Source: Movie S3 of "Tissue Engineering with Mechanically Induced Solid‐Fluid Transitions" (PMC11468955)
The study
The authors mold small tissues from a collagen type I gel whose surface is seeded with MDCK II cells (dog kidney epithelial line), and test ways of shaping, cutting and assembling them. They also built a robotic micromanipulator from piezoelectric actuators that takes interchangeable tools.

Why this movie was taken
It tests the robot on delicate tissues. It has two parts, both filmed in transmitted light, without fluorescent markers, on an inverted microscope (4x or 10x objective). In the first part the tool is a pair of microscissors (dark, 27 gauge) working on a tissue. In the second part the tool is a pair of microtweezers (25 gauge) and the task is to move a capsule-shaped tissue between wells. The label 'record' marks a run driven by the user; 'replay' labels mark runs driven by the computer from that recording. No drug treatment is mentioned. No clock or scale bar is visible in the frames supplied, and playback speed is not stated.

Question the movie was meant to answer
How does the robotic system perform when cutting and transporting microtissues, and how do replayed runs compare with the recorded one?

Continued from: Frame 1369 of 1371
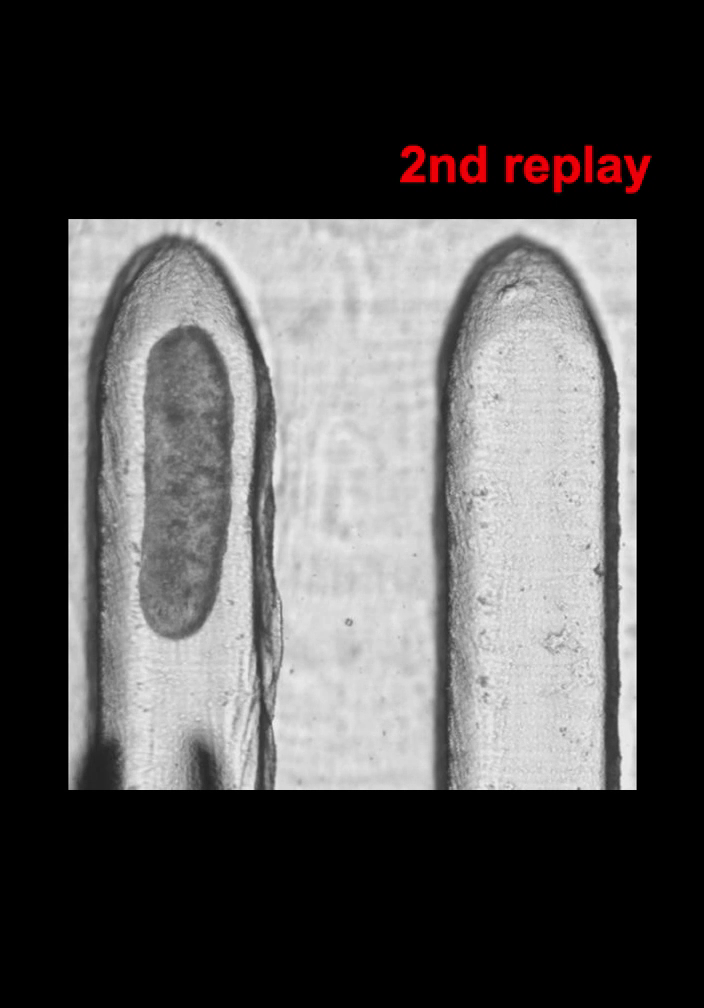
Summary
Each microtissue works as a soft composite: a collagen I network probably carries most of the load, while MDCK II cells cover its surface. The frames carry no clock, so times are frame numbers.

Early on (1–211), the slab was pushed, turned and bent as the scissors closed and reopened on it (by 172), leaving a slit about a third of the way across that gaped only slightly. By 265 it lay rotated, with the lips pressed together. A second, roughly perpendicular cut (391–493) left a corner flap hinged on uncut collagen. The flap sprang back as the blades began to part and shifted, and the first seam reopened as they withdrew, so its lips had not firmly rejoined.

An intact capsule (565 onward) was then gripped, lifted and carried to the neighbouring well and back three times: recorded (745–895), first replay (976–1096) and second replay (1216–1369). It moved as one body, looked narrower between the jaws and at its free end in transit, and regained its shape after each release. No step required active cell contraction; the responses look elastic and passive.

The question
The movie answers this partly. The scissors made two fairly straight, local cuts without shredding the slab (211, 493), but the slab slid and turned, and no cutting replay is shown.

For transport, both replays completed the recorded out-and-back task, and the capsule kept its shape with no obvious tear (745, 1069, 1369). At matched slow steps the jaws' outline mostly overlapped the recorded one by 80–93%. The second replay followed the first at a nearly constant delay of 240 frames, whereas the replays took about 30 frames less than the record over its roughly 200 frames; editing could contribute. The tissue's behaviour was less uniform. On outward trips its free end projected about a quarter of its length beyond the jaws in all three runs, but on return trips about 17% (record), 28% and 31% (841, 1069, 1312). Release position and tilt also varied (895, 1096, 1312). The jaws' wide opening and closing realigned it (976, 1216).

Two successes cannot give a failure rate or positional precision, and transmitted light cannot assess viability or junctions.

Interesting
1. *Little gaping after cutting (211, 493).* The slab may store little tension, through weak cell traction or relaxed collagen, although MDCK monolayers in alginate tubes contract strongly enough to detach (PMC6398478). Confidence is low to moderate, because wall contact and blade wedging affect the gap. Cut free-floating slabs with and without blebbistatin, and track recoil by high-speed imaging.

2. *Weak adhesion to wells and metal (745, 841, 1369).* The capsule lifts off without an obvious sheet left behind and eventually leaves the jaws. An outward-facing apical surface could explain this, since the apical protein podocalyxin usually acts against adhesion (PMC1796660), as could a non-adhesive well or short contact. Confidence is high that adhesion is weak, low about the cause. Stain podocalyxin and laminin, and measure pull-off force after different contact times.

3. *Patchy cell cover (1, 391, 1369).* Dark patches in the slab and mottling in the capsule may mark crowding, multilayering or dying cells, perhaps linked to edge curvature or uneven seeding. Confidence is moderate for uneven cover, low for cause. Image nuclei, E-cadherin and cleaved caspase-3 confocally, before and after handling.

